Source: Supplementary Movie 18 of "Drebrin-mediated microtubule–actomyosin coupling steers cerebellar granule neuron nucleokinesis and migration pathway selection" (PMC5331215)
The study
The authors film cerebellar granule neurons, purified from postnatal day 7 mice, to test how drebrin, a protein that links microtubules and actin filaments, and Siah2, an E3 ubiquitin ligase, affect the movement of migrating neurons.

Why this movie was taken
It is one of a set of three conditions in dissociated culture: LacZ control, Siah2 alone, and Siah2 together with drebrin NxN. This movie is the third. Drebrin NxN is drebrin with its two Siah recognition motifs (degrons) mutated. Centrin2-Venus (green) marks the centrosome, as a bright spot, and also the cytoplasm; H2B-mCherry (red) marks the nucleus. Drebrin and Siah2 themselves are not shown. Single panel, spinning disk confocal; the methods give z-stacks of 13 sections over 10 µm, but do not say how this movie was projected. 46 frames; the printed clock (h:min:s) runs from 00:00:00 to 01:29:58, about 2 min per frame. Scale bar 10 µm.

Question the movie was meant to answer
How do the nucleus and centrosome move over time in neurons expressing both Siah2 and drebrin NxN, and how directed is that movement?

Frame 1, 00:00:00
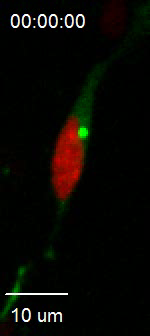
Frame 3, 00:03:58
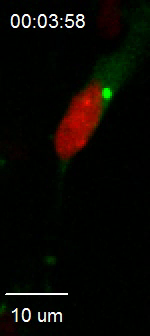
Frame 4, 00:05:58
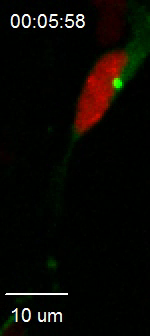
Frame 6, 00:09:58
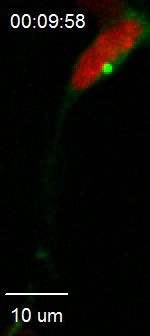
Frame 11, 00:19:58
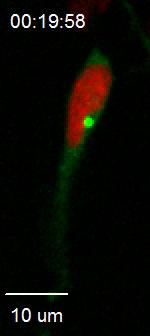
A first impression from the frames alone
The nucleus moves past or away from its centrosome in both travel directions. Seen: the nucleus slides past the centrosome toward the original front (00:04–00:10) and toward the old rear (00:32–00:34, 01:14–01:20). It also leaves the centrosome behind at its trailing tip (00:56–01:06). The relative displacement cannot be drift. The centrosome generally makes smaller excursions than the nucleus and catches up during pauses (00:37–00:44, 01:24–01:26). Known: nuclear overtaking of the centrosome has been reported in granule neurons. Inference: the centrosome may behave like an anchored body that follows the nucleus with a lag, rather than pulling it. Unusual here is that it repeats in both directions in one cell; whether drebrin NxN or Siah2 increases it is open.

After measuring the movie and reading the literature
Nucleus overtakes its centrosome once, before reversing
In one cultured cerebellar neuron that turned back three times, the nucleus fully overtook its centrosome once, drew level with it twice and left it further behind once; overtaking of this kind is already described for migrating neurons, and neither body consistently moved first.

What cannot be tested comes first: one cell filmed every 2 minutes cannot show what pulls the nucleus, nor any effect of drebrin or Siah2.

A migrating granule neuron is thought to move in two strokes: the centrosome enters the leading process, then the nucleus follows. The first reader saw the nucleus pass its centrosome in both directions and suggested that the centrosome is an anchored body trailing the nucleus.

I tracked both bodies in all 46 frames. Of four episodes, one is a full overtake. The cell starts upward with the centrosome 6.1 um ahead at frame 3; the nucleus then moves 11.6 um while the centrosome moves 3.2, and by frame 7 the centrosome is 4.1 um behind. In two downward episodes (frames 15-18, 38-43) the nucleus only draws level. In the fourth (frames 29-34) the cell moves back up and leaves a centrosome already at its rear, the gap growing from 1.7 to 7.5 um. Drift cannot do this, as the offset is relative. The first reader was right that the centrosome usually travels less: less in 4 of 4 runs (32).

The lagging follower is not supported as a rule. Velocities correlate best at zero lag (0.80, flanks 0.50 and 0.47; 25), and the asymmetry is -0.03 (CI -0.28 to 0.15; 32). By half-displacement time the nucleus is earlier in 2 of 4 runs, the centrosome in 1, and 1 is tied (32). The centrosome is ahead in 22 of 31 large nuclear steps: 17 of 17 down, 5 of 14 up (25). Against my reading, the longest downward run is nucleus-first, and in the EB1M movie the centrosome does follow in a regression; in EB3M the reverse holds (25).

None of five other movies shows a like overtake with reversal, though slow side crossings occur in two, and the shRNA control has as many nucleus-dominant windows (6) as this cell (25). Backward nuclear excursions reach 16.8 um here and at most 3.6 elsewhere (32), with one cell each.

Figure 8c plots this very cell: all 7 nuclear and 7 centrosome time points fall in the order of my tracks (14, 31). Its reversals are thus in print, but overtakes and offset are not measured. The authors say that granule cells change direction stochastically in vitro (30), and the review file says the centrosome then swaps processes (21). Overtaking is a named event, 'N-C inversion' (36), and backward nuclear steps are known in granule cells (34).

What remains is that one overtake preceded one of three turns. That is an anecdote. A useful note is that the cell chosen to show rescued direction turns back three times, with a nuclear straightness of 0.17 (32); the paper's rescue claim rests on pooled cells, which I could not test.

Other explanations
Probabilities are not exclusive.
(a) Anchored follower with a lag: FOR - episodes 1 and 4, larger nuclear travel in 4 of 4 runs, nucleus first by half-time in 2 of 4 runs (25, 32), EB1M regression (25). AGAINST - no overall lag (CI spans 0), 1 of 4 runs centrosome-first, 1 tied, one centrosome-dominant advance in frames 18-23, 22 of 31 large nuclear steps with the centrosome ahead (25, 32). A lag well below 2 min is not excluded. About 12% as a general rule.
(b) Drebrin NxN/Siah2 causes it: FOR - largest reversal among 6 movies (32); population data show nuclear but not centrosome direction rescued (16, 17). AGAINST - 1 cell; both bodies are unstraight here (0.17, 0.27); authors state granule cells turn stochastically along glia in vitro (30, 21); the shRNA control shows nucleus-dominant steps too (25). About 10%, untestable.
(c) Drift, focus or projection artefact: FOR - projection method unknown. AGAINST - relative measure, shift of 10 um against a spot of about 1.5 um, neighbour moves differently (1, 13, 14). Under 3% for episode 1; levels 2 and 3 could be nuclear shape change or overlap in z in part.
(d) Nuclear rotation carrying the spot: FOR - the spot changes lateral side in frames 17-22 (15). AGAINST - the nucleus translates 11.6 um in episode 1 with its long axis kept (12, 25). About 10% contribution; rotation not measured.

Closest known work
Nearest opened: PMC3728923 (36), review naming 'N-C inversion', transient overtaking of the centrosome by the nucleus in many migrating neurons, then return of the centrosome to the front; cites Umeshima 2007 for granule cells, Distel 2010, and neocortical neurons. Same: overtake and reset. Left as new: only that the one overtake comes just before a turn, in one cell.
PMC7080992 (opened, 33): centrosome moves dynamically around the nucleus, casting doubt on cortical anchoring. Same phenomenon; no reversal case in the passages read.
PMC11310688 (opened, 34): granule-cell nuclei move forward with frequent backward steps, imaged every 30 s, needing dynein, kinesin-1 and Nesprin-2. Same: backward nuclear moves; differs: no overtake measured in the passages read.
PMC4522564 (opened, 35): interneurons on N-cadherin reverse polarity, about 30% with rear Golgi/centrosome, synchronous movements; on cadherin loss the centrosome moves front to rear and direction reverses often. Same: reversals and front-rear swap; different neuron.
Primary paper PMC2000450 (Umeshima 2007) and PMC6048600: tried, not available (39, 40), so known only through reviews.

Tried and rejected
Lag tests: cross-correlation, block bootstrap, half-displacement times and one-step regression give no consistent leader in the main cell; no cross-term exceeds 1.4 standard errors (25, 32). Other movies disagree: EB1M centrosome follows (0.63+/-0.20), EB3M nucleus follows (0.42+/-0.16), shRNA control negative (-0.22+/-0.10) (25). Offset against next nuclear step: significant in main, LacZ and EB1M (r 0.44, 0.60, 0.40), not in Siah2, shRNA control or EB3M (25).
Limits: LacZ centrosome track failed after frame 26 and was cut; EB1M frame 30 interpolated; EB1M and EB3M have no bar and assume 6.2 px/um; lobed nuclei in Siah2 and EB3M weaken the axis.
Positive control: the same measure finds the visible centrosome advances and nuclear catch-up in the shRNA control (9, 25).
Corrected from my first version: I had called both upward runs nucleus-led. By half-time the first is centrosome-first (2.3 against 5.0 min).

